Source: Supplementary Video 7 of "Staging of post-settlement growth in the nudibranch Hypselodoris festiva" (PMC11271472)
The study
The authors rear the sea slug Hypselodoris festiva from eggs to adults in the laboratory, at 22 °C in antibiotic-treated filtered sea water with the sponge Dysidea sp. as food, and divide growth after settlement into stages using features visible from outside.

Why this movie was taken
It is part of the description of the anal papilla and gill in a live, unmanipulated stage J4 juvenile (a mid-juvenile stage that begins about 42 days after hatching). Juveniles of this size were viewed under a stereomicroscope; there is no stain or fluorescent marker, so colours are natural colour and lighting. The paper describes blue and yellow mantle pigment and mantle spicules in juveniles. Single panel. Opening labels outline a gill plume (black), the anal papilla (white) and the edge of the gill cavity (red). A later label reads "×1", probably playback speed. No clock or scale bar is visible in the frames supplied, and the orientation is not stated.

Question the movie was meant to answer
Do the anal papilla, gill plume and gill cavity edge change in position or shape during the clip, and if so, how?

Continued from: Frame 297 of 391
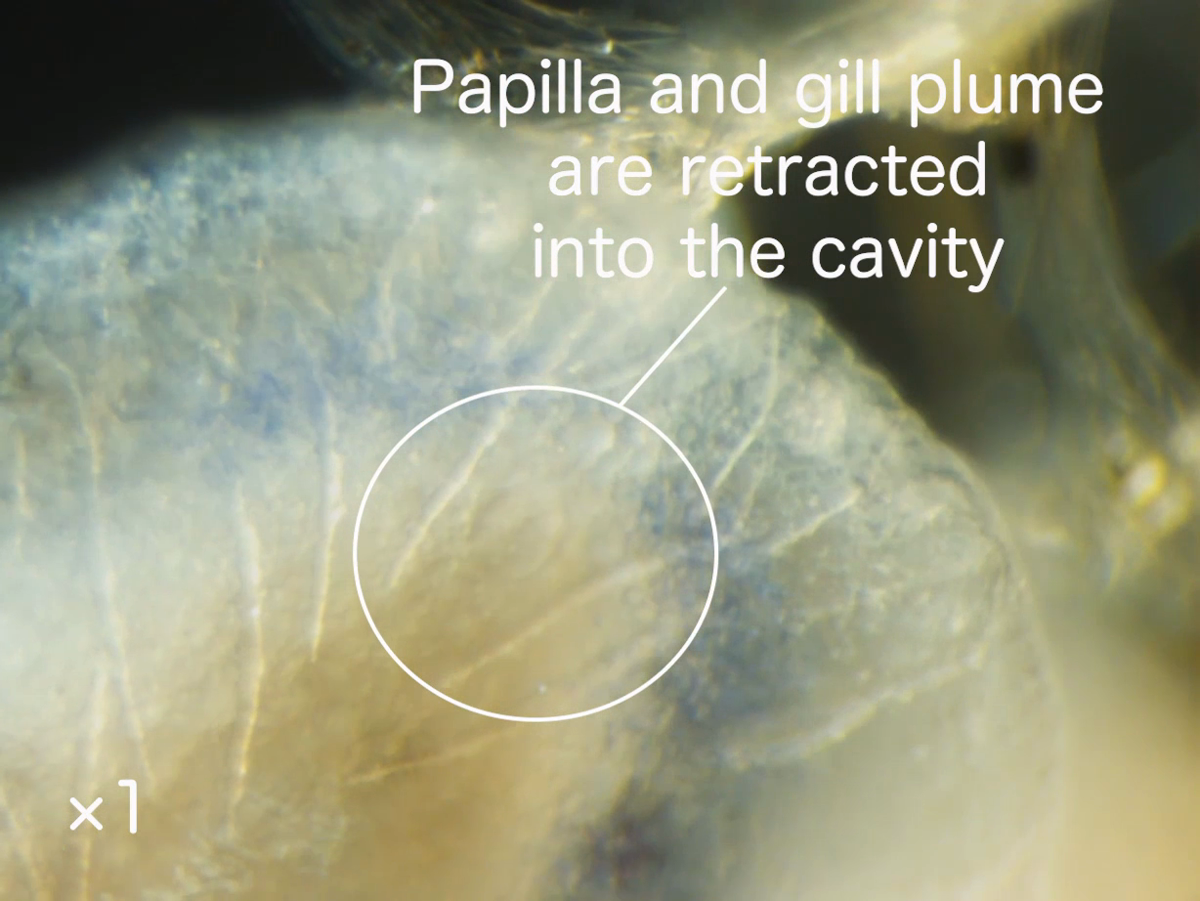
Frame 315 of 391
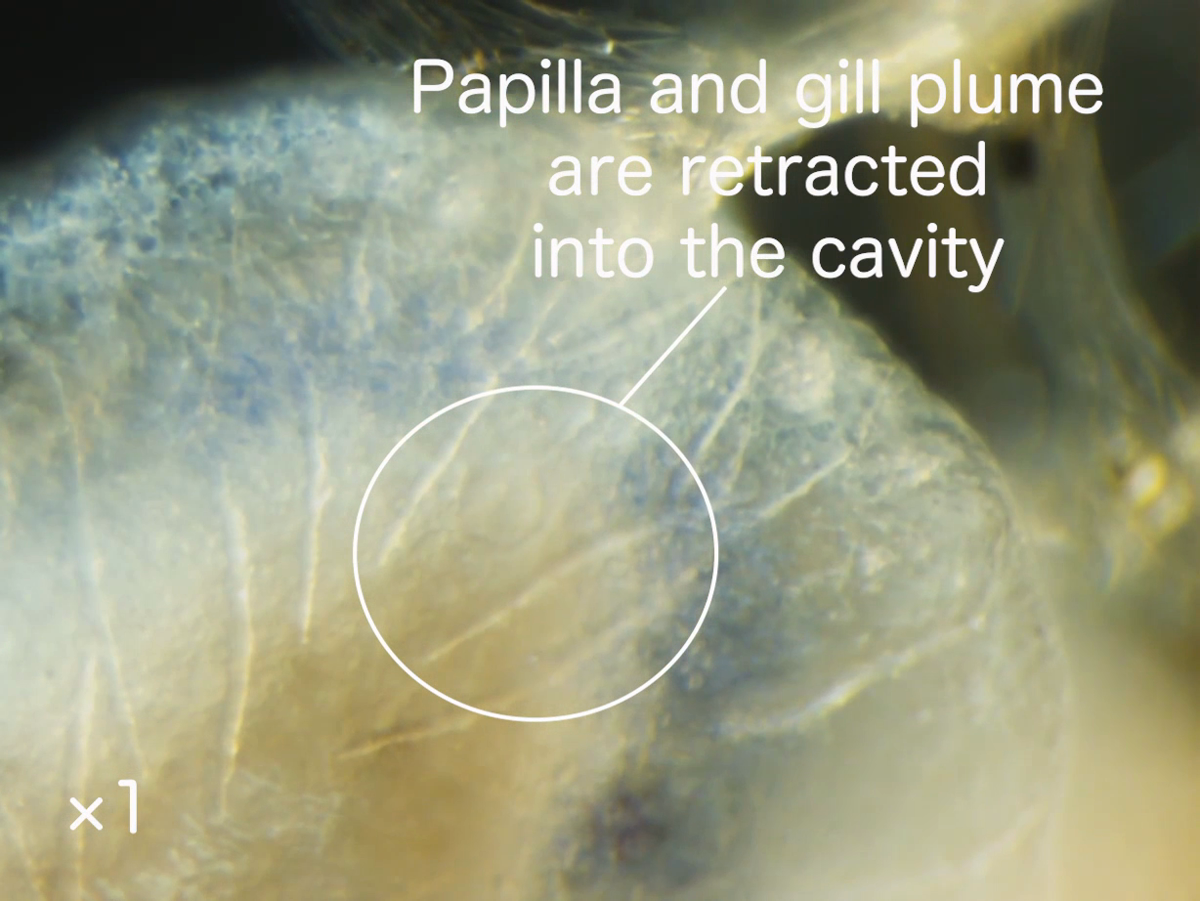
The juvenile carries its mantle farther outward and its papilla ends up drawn well into the cavity. In the circled site a faint, nearly circular ring remains beside the oblique spicule, with no finger-shaped papilla reaching past it and no brown recess open next to it. The ring is about as small as at the start of the interval and the papilla's end lies closer still to the spicule, so the organ is probably held just inside the rim. Sustained retractor contraction would keep it there. No plume is visible.

Spicules, far pigment, rear pigment and the rearmost dark patch all move the same way in small steps, and the edge beside the fibrous material moves farthest, so this side is spreading or rolling as it goes. The far pigment resolves into separate granules while the fibrous material stays equally clear, which favours tissue rising into focus. That rise also explains why the ring, at another depth, is faint.

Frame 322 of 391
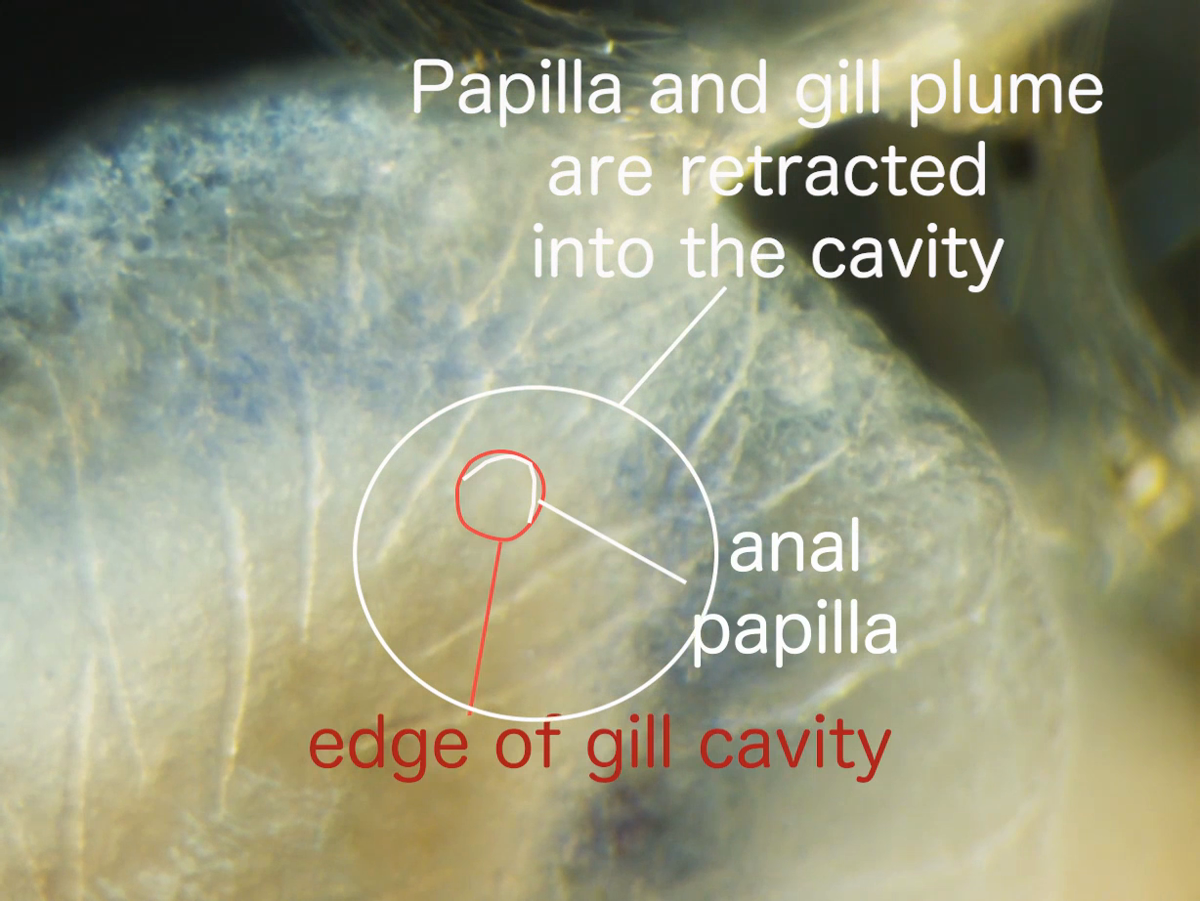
The juvenile holds its anal papilla inside its gill cavity. The authors' new outlines trace the cavity edge as a small complete ring and put the papilla's curved end just within it, whereas in the opening image papilla and plume both reached beyond an open arc of rim. The outlines fall on the faint ring beside the oblique spicule, which supports reading the outer curve as the cavity edge and the inner one as the papilla. No plume is outlined, so it is probably hidden deeper in the cavity. Retractor muscle shortening would withdraw the organs, and circular muscle around the rim could keep it drawn over them, though neither muscle is seen here.

The traced ring is about as wide as the opening arc, part of which was hidden by the organs, so the two drawings alone do not show how much the rim has narrowed.

Before the labels appear, the mantle only creeps a little farther toward the fibrous material. The image then seems to be held for labelling, so its stillness says nothing about the animal.

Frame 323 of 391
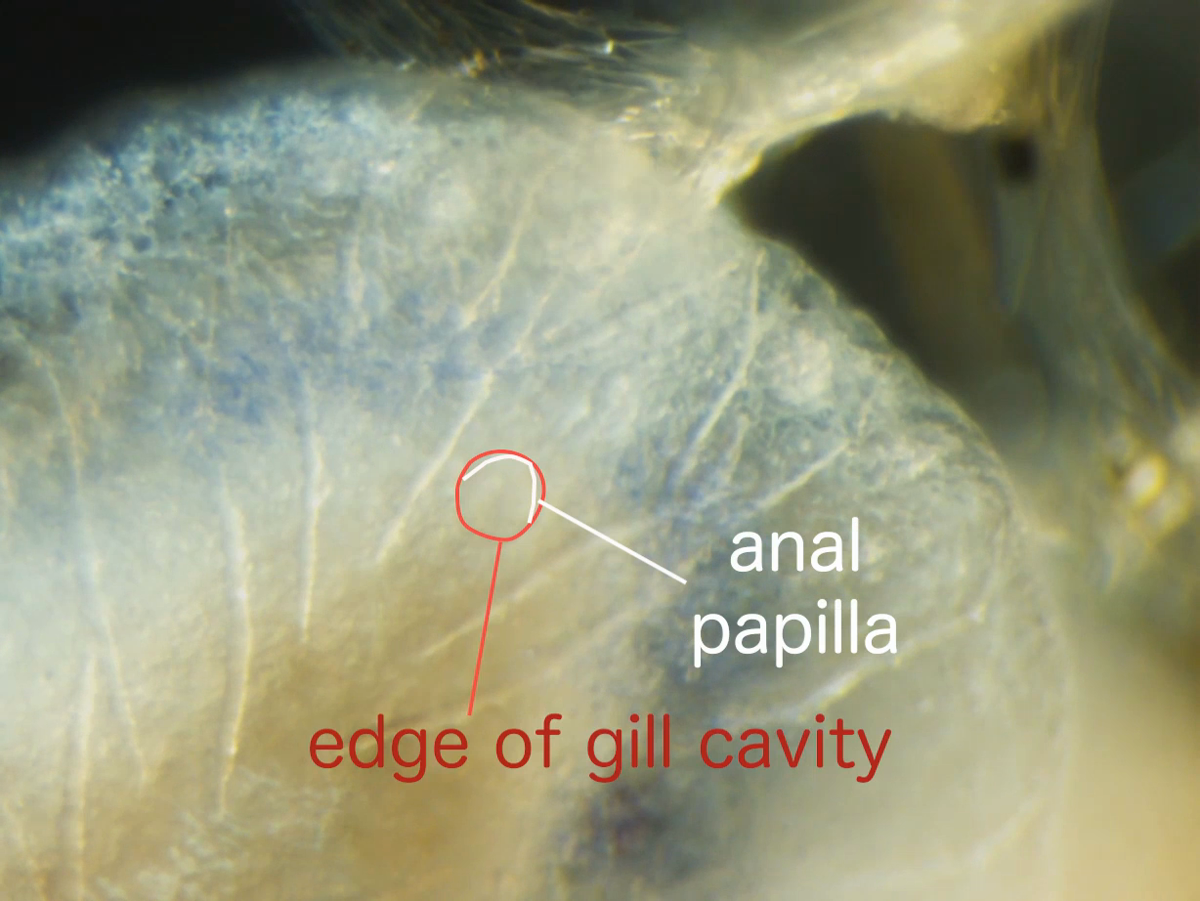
The juvenile does not visibly change here. The papilla's outlined edge still lies just inside the rim of the small gill cavity, and the spicules, pigment patches and mantle margin keep the same positions beside the fibrous material. Only the authors' "retracted" label and its circle have gone, so their removal is not evidence that the organs have begun to re-extend. This fits the image still being held for labelling, and it says nothing about whether the living animal was keeping its papilla and rim still.

With the lettering gone, the far mantle can be seen reaching up to the fibrous material, with slender spicules running through the wall between that margin and the cavity. The animal is therefore shown at its fullest outward swell with its papilla within the rim, the same pairing of spread mantle and short papilla as in the earlier cycles. No plume is outlined, so the gill cannot be compared.

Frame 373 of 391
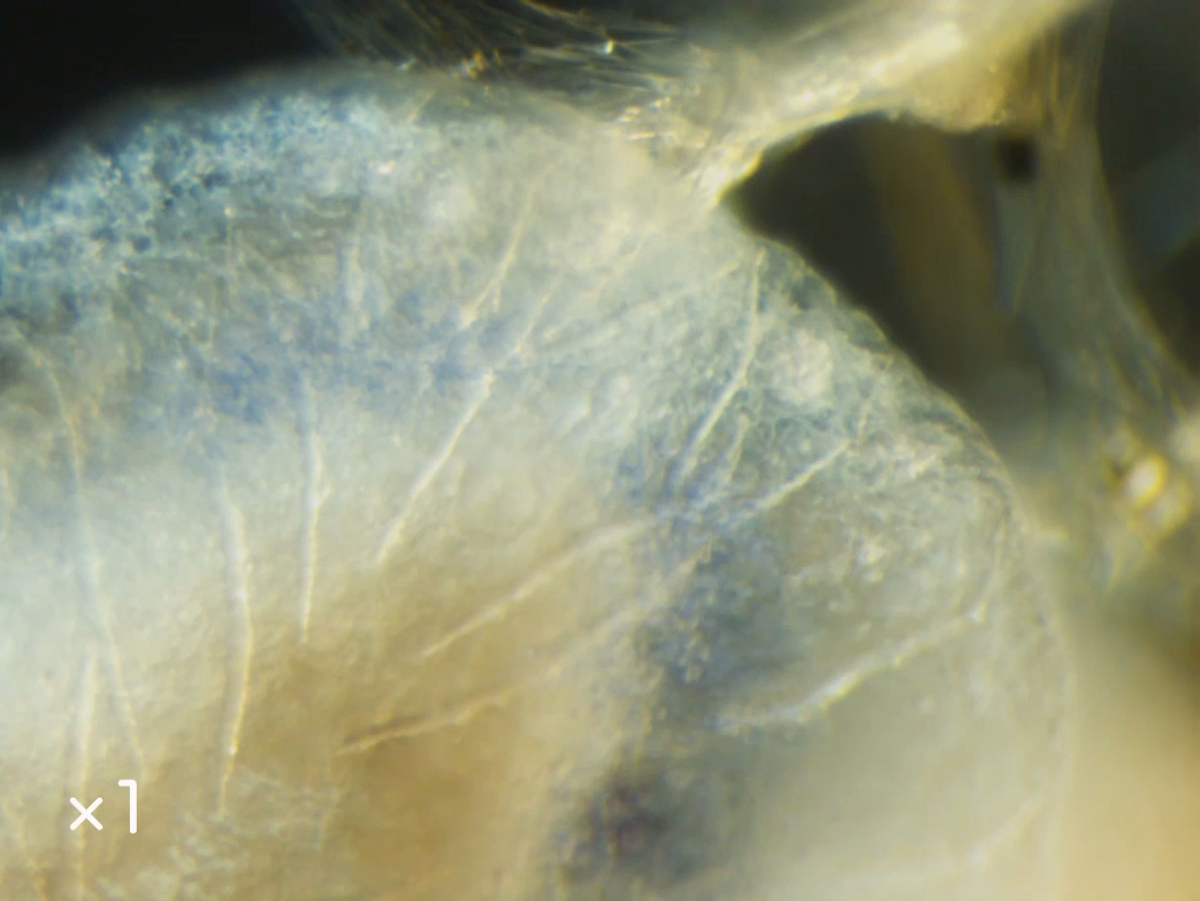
The juvenile keeps its papilla and gill withdrawn when live footage resumes at the very end of this interval, with the outlines gone and "×1" back. Until then every spicule and pigment patch is fixed, so the image was being held, and those frames say nothing about muscle activity. Once it runs, the mantle is still spread against the fibrous material and has hardly moved.

Where the papilla and rim were traced, a very faint circle remains beside the oblique spicule, about the size of the authors' outline, with no finger-shaped papilla projecting from it. The cavity edge is therefore probably still drawn around the papilla, as it was before the labels appeared. The ring is too faint to show a small change in its width, and no plume can be seen.

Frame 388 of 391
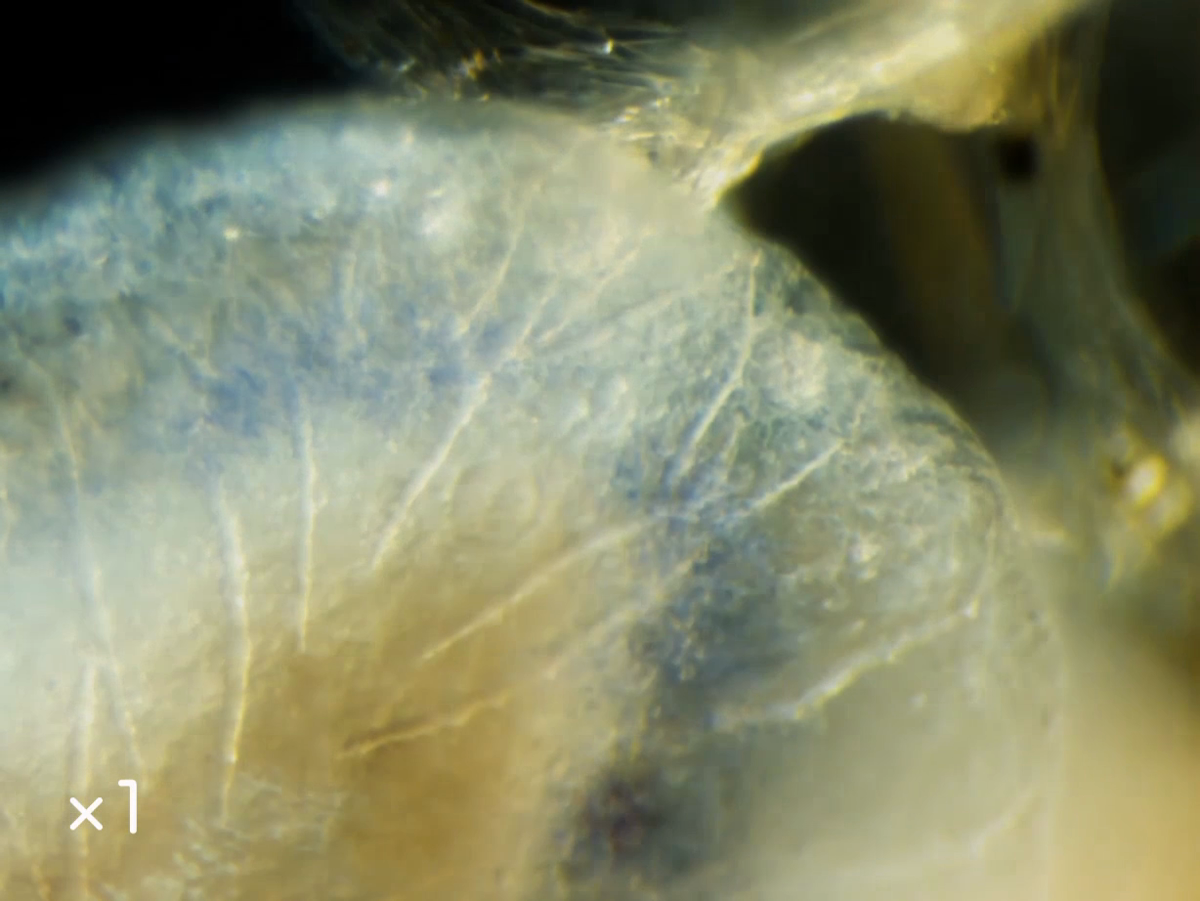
The juvenile's far mantle begins to draw back in, reversing the outward swell, while its papilla stays withdrawn. The far margin sinks toward the gill site in small, steady steps, and the spicules beside that site move much less while the rear pigment hardly moves. The fibrous material stays in place, so the wall is probably shortening as local body-wall muscle contracts, or rolling away. The granular far pigment blurs as a pale speck just inside it sharpens, which favours some tilt. The whole image, background included, also fades late in the interval, which is an editing fade, so the pigment's deeper look is not a physiological change.

The ring beside the oblique spicule becomes easier to see as the surface sinks and keeps about the size at which it was traced. No papilla or plume tip reaches past it. Earlier in the clip an inward draw of the mantle brought the papilla out again. Here it has not, at least over this short stretch, so the organ is probably being held in by sustained muscle contraction.

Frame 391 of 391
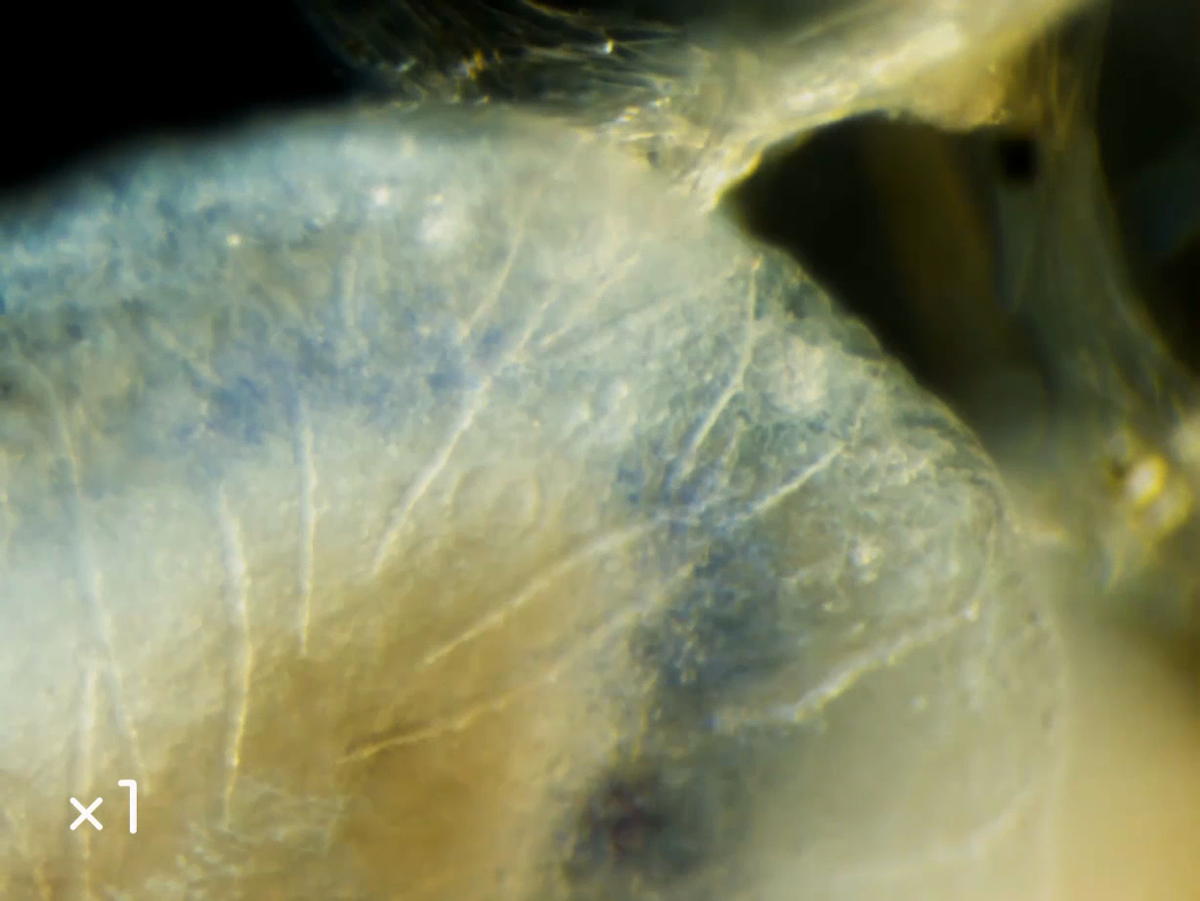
The juvenile continues the gentle inward draw of its far mantle to the end of the clip. The far margin, its pigment and a pale speck just inside it sink toward the gill site in small, even steps, while the spicules nearer the site follow by a little less and the rear edge moves least. That gradient again fits slight body-wall shortening or rolling, probably by local muscle contraction, rather than the whole slug sliding.

Beside the oblique spicule, the small rounded ring of the cavity edge is slightly easier to see, probably because the surface is sinking back toward its depth. It is no wider than before, and no papilla or plume tip emerges.

The clip therefore ends with both organs withdrawn. The papilla got there in steps, shortening three times as the mantle moved outward and lengthening again after the first two, before staying short inside a ring-like rim. The plume was lost from view near the start and never returned.

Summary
The rear mantle of this juvenile carries a gill plume and an anal papilla on a shared base inside a gill cavity. In other chromodorids, disturbed animals pull in the gill (PMC3631210). Retractor muscle probably does the pulling and haemolymph pressure the pushing out, but neither is visible here.

The images before frame 85 and from 321 to 372 are held for labelling. Live footage labelled ×1 fills the rest, with a probable cut at frame 95 and refocusing around 151–175. No clock is visible, so I give frame numbers.

At frames 85–94 the papilla is a long finger and the plume a short lobe with a finely folded tip. Around frame 95 the plume tip disappears and does not return. The papilla shortens to about two thirds of its length by 104–116, re-extends to a narrow finger by 136, shortens again by 158, re-extends by 182–204, and shortens a third time by 212. It then stays short. A ring, probably the cavity edge, forms around it and shrinks between about 282 and 297. The authors trace the papilla just inside this ring at 321.

The mantle moves outward during each shortening and draws in during the first two re-extensions. It draws in again at 220–272 and 373–391 with little or no re-extension.

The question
Yes, both organs change position and shape. The papilla is withdrawn in steps, with its free end drawing back toward the oblique spicule by about 40–55 pixels in each of the first two shortenings while its base moves much less. Nearby mantle landmarks shift far less than the papilla's free end between 152 and 204, so foreshortening of the skin does not explain the second cycle. The third shortening (205–212) is less certain, because the base also moves.

The plume goes from a visible lobe to hidden at about frame 95, but the probable cut prevents timing it. The near cavity edge first shows as the border of a brown recess, open when the papilla is long and nearly closed when it is short. The later ring shrinks by about a fifth between 282 and 297, so the rim probably narrows over the papilla. The authors' first and last outlines cannot show this alone, because the first traces only part of the rim.

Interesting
1. Papilla length and mantle posture are linked early but not late. The papilla shortens as the mantle moves outward and lengthens as it draws in for two cycles, then hardly lengthens on the third inward draw (220–272). Contraction may displace haemolymph from the organ into the mantle, with a sustained retractor contraction later holding the papilla in. Moderately sure of the pattern, unsure of the cause; body tilt could add to both. Recording from two angles while tracking papilla length and margin would test it, as would comparing animals treated with a muscle relaxant.

2. The papilla re-extends twice while no plume reappears (116–136 and 174–204). The two organs may have separate muscles even though they share a cavity. Low to moderate confidence, because a pale plume could be hidden behind the papilla. Phalloidin staining of the muscles, and focal stacks through a withdrawal, would decide. The authors' clip of a younger juvenile shows rhinophores withdrawing and re-emerging within one recording, so brief, reversible retraction is not unique to this site.

3. A pale, rounded body lies within the mantle near the margin beyond the gill site and travels with the tissue (frames 136, 212, 315 and 382). Similar faint round bodies lie inside the margin of the juvenile in the authors' excretion clip. Adult Hypselodoris store sponge-derived defensive compounds at their highest concentrations in mantle dermal formations (PMC3631210), so this could be an early one. Low to moderate confidence; a spicule cluster or surface bump is possible. Histology, and chemical analysis before and after sponge feeding, could decide.

